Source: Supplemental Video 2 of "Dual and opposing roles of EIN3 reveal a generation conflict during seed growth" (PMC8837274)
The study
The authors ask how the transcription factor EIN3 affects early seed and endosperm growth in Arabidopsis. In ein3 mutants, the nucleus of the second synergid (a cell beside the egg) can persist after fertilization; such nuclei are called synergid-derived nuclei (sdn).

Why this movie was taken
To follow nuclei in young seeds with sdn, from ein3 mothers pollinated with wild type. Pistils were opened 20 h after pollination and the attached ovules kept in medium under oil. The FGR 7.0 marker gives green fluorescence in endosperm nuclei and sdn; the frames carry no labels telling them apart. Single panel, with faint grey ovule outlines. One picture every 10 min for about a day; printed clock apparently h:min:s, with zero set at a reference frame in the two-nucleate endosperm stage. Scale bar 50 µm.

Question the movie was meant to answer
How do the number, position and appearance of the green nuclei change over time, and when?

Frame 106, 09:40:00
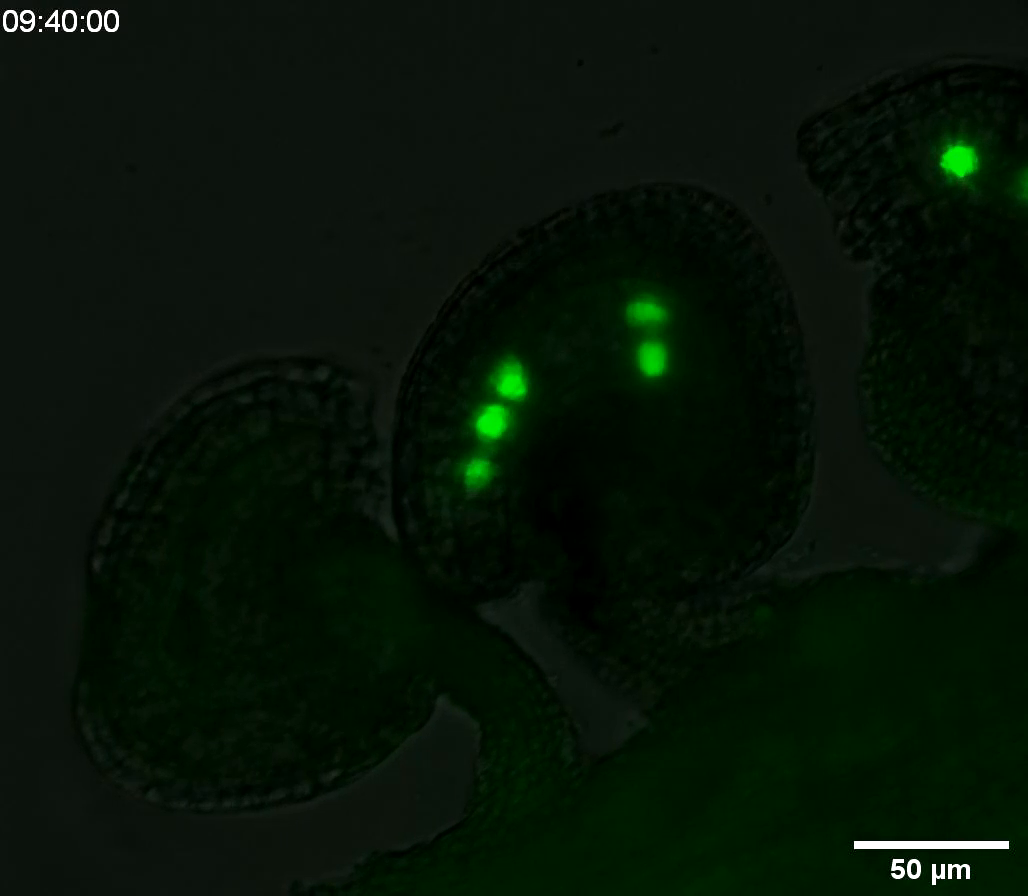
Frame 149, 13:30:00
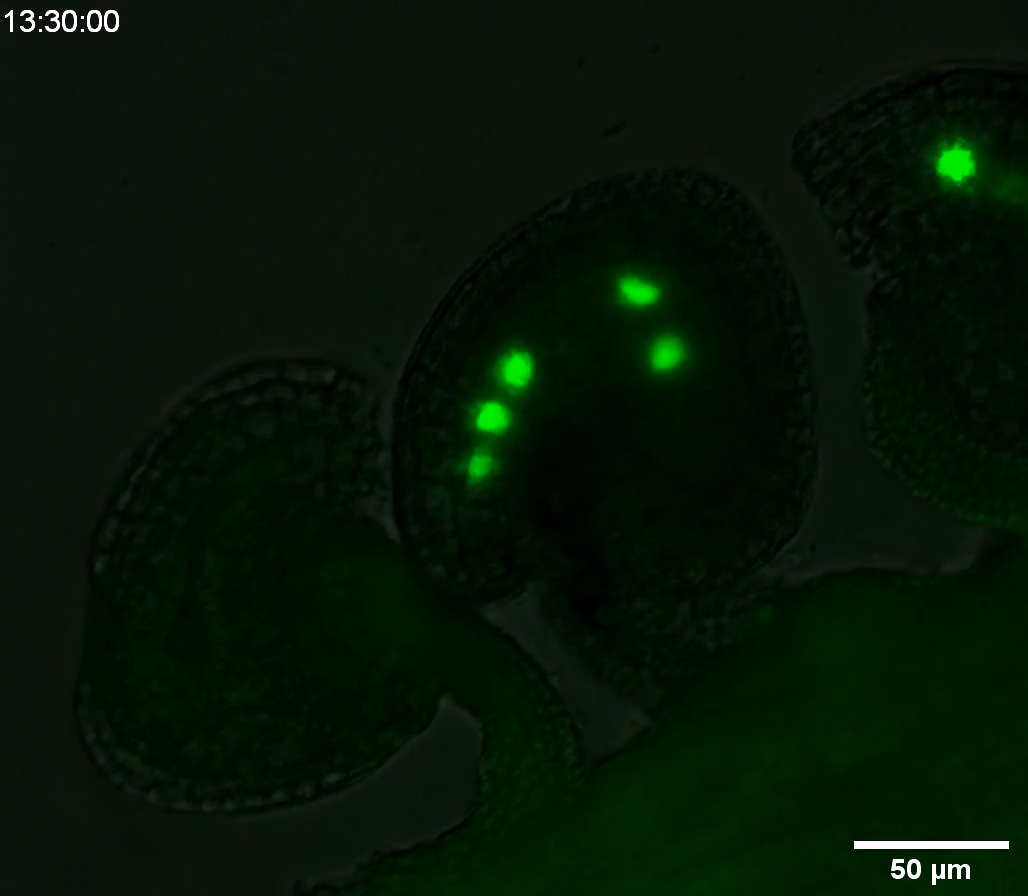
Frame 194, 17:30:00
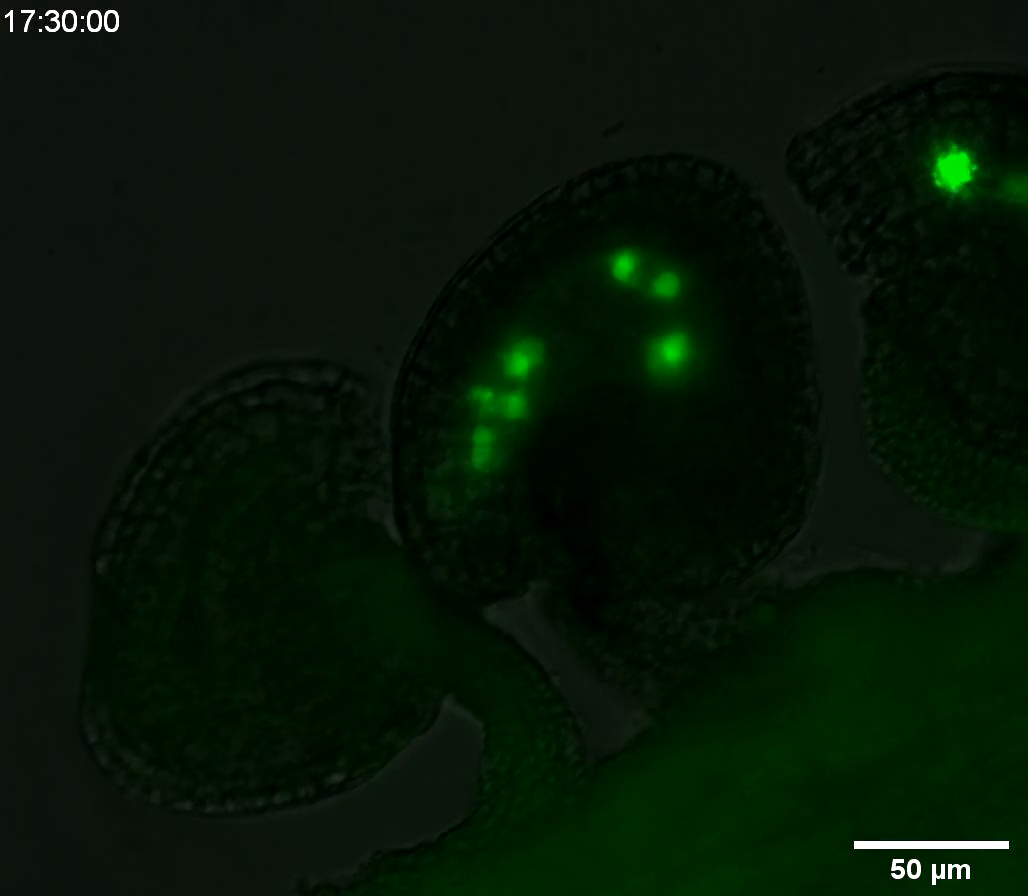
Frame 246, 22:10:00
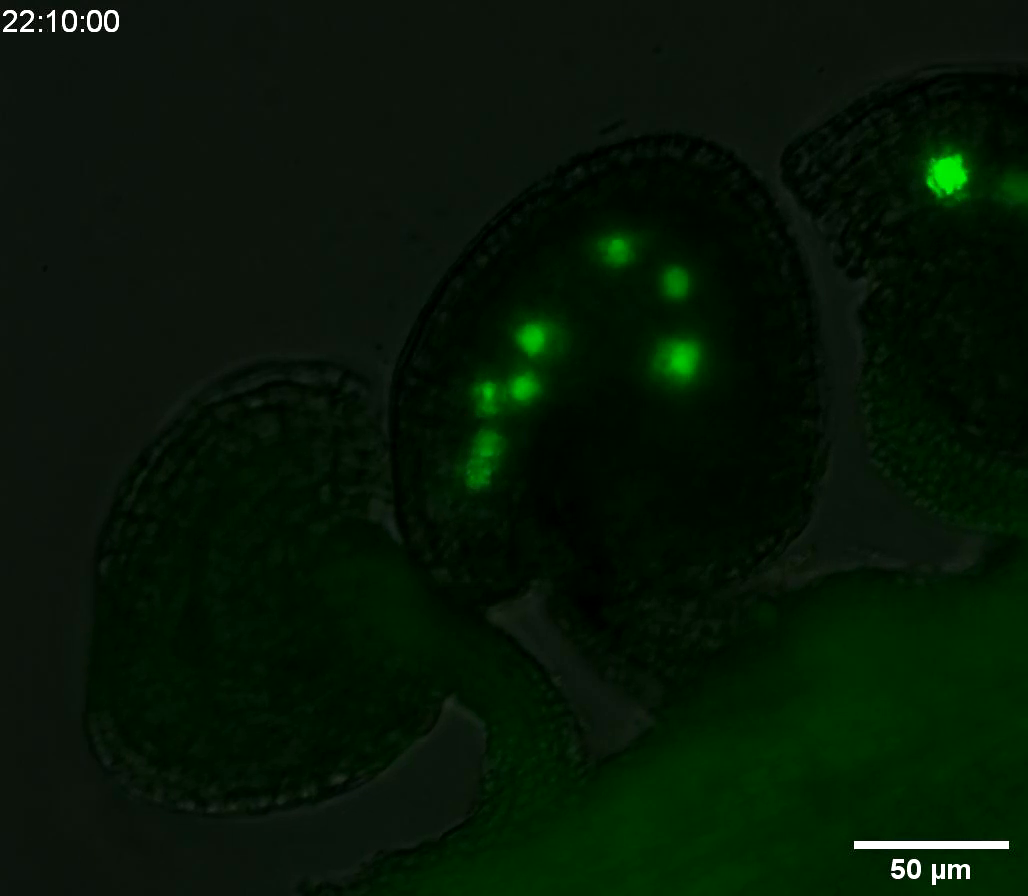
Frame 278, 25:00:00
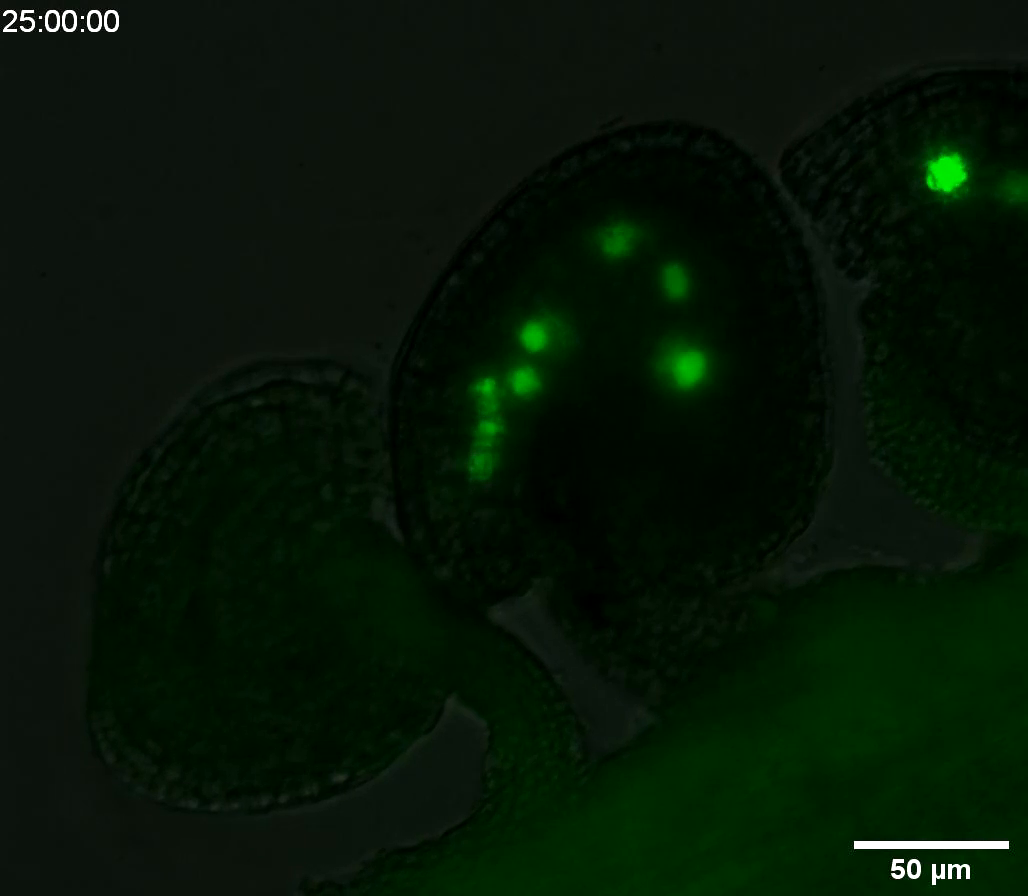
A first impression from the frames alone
Mitotic timing is regional: the far end leads in the second mitosis and the sdn keeps time with its micropylar neighbours. Seen: far nuclei are dispersed at 15:20 while the micropylar nuclei and probable sdn are still compact, and these disperse by 15:30. Far daughters also re-form first (about 16:40 against 17:00–17:10). The sdn therefore follows its local neighbours rather than acting on its own schedule. Inference: a mitotic wave or a local clock, with the sdn exposed to the micropylar cytoplasm. This is stronger evidence of cytoplasmic connection than simple synchrony, but at 10 min sampling the lead is one frame.

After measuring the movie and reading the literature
Far seed nuclei divided first in one round
In one division of one young mutant seed the far-end nuclei started 10-20 minutes before the near-end nuclei and the leftover synergid nucleus started with the near ones, but across both films the far end clearly led in only two of five divisions.

Nuclei of the young endosperm share one cytoplasm; their green label spills out around division and then returns. The claim is that the far end goes first and that the synergid-derived nucleus (sdn) keeps time with the near, micropylar nuclei.

What is missing comes first. Testing a local clock or a cytoplasmic link needs faster imaging of many sdn seeds and a tracer, and neither exists in these files. The sdn claim therefore rests on one seed, and on the one of its two divisions in which the ends differ.

In that division the observation holds. The far pair lost half its contrast at 15:10 and was fully dispersed at 15:20; the micropylar pair and sdn were compact at 15:20 and dispersed at 15:30. The half-contrast order held in six of six analysis settings, and re-formation ran in the same order. A neighbouring seed's nucleus stayed steady, which argues against focus or lamp changes.

The wider rule is weak. Across three seeds in two films, the far end clearly led entry in two of five divisions; three were unresolved and none reversed. The second case, the back seed of the companion film, had a lead of 10-30 min, though its own sdn status is unknown. In the main seed's first division all nuclei entered together and the micropylar nucleus re-formed level with or slightly before the far one. This supports loose regional timing and not a fixed wave.

For the sdn, entry in the same 10 min step as its neighbour in two of two divisions about 14 h apart makes independent timing unlikely. Against tight coupling, it re-formed last or joint last both times, and after the first division the authors still mark it as one. Dispersed green stayed brighter at the two ends with a dim gap, which fits limited mixing; that is inference.

The source paper prints this moment in Figure 1B at 13 h 50 min. The passages read say the sdn follows the endosperm's division regime without mentioning regional order, and Figure 2C times whole seeds. Figure S1 shows paternal GFP in 90% of 48 sdn, already better evidence of molecular exchange than this timing. Searches found no open paper measuring the offset; an older study of endosperm mitotic domains is recalled but was not retrievable. What remains new is small: a measured, occasional offset between ends, seen in two of five divisions.

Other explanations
1) Fixed far-to-near wave. For: 2 of 2 resolved entries are far first, which chance alone gives half the time if the ends merely agree or disagree on direction. Against: 3 of 5 unresolved, one exit tied or slightly reversed. About 20%.

2) Focus or dimming of far nuclei. For: the lower far nucleus was dimmer from about 14:20. Against: green fills the far sac in one step, the offset recurs at exit, and the neighbour is steady. About 3%.

3) Sdn on its own schedule, coinciding by chance. For: one discriminating round, late re-formation, no visible doubling in the first round. Against: entry in the same 10 min step as its neighbour twice, about 14 h apart, 2 of 2. About 10%.

4) Sdn signal is glare from its neighbour. Against: its own local contrast falls 54 to 15, and the authors mark one sdn before and two after this division. About 3%.

5) Nuclear ploidy or size rather than position. Against: the presumed haploid sdn enters with presumed triploid neighbours, after the triploid far nuclei. Not tested.

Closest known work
Nearest opened: PMC8837274, the source. Same seed; it prints the offset frame and says the sdn follows the endosperm's division regime. New here: measuring the offset, finding it in a second seed, and showing it is absent or unresolved in 3 of 5 divisions.

PMC11953305 (opened at passages): maize persistent synergid, with eventual synergid-endosperm fusion. No mitotic order in the passages read.

PMC4160995 (opened at passages): review of EIN3-dependent removal of the second synergid. No mitotic order in the passages read.

PMC6258693 (opened at passages): start of endosperm nuclear division. No regional timing in the passages read.

PMC3616919 (not opened; abstract opening): Drosophila syncytial nuclei divide synchronously, later in waves starting at the poles. Same kind of phenomenon, different organism.

Leads from memory, not opened: Boisnard-Lorig et al. 2001, 'syncytial endosperm is divided in mitotic domains' (searched by title, not found), which may already cover regional timing. Maruyama 2015 and Völz 2013 are cited by the source and were not read.

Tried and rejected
Focus or exposure change: rejected. Duplicated or spliced frames: rejected, clock continuous. Dependence on box size or background scale: order unchanged in 6 of 6 settings for the main second round and the mmc2 back seed, but settings decide the mmc2 front seed's second round. Far end first in every division: rejected, 2 of 5. Offset caused by an sdn: not supported, since the mmc2 back seed has the offset; but that film's 'without sdn' label may refer to the front seed, and the back seed has a faint green patch at its micropylar end, so its sdn status is unknown. Stronger evidence of cytoplasmic connection than synchrony: not accepted, one discriminating division.

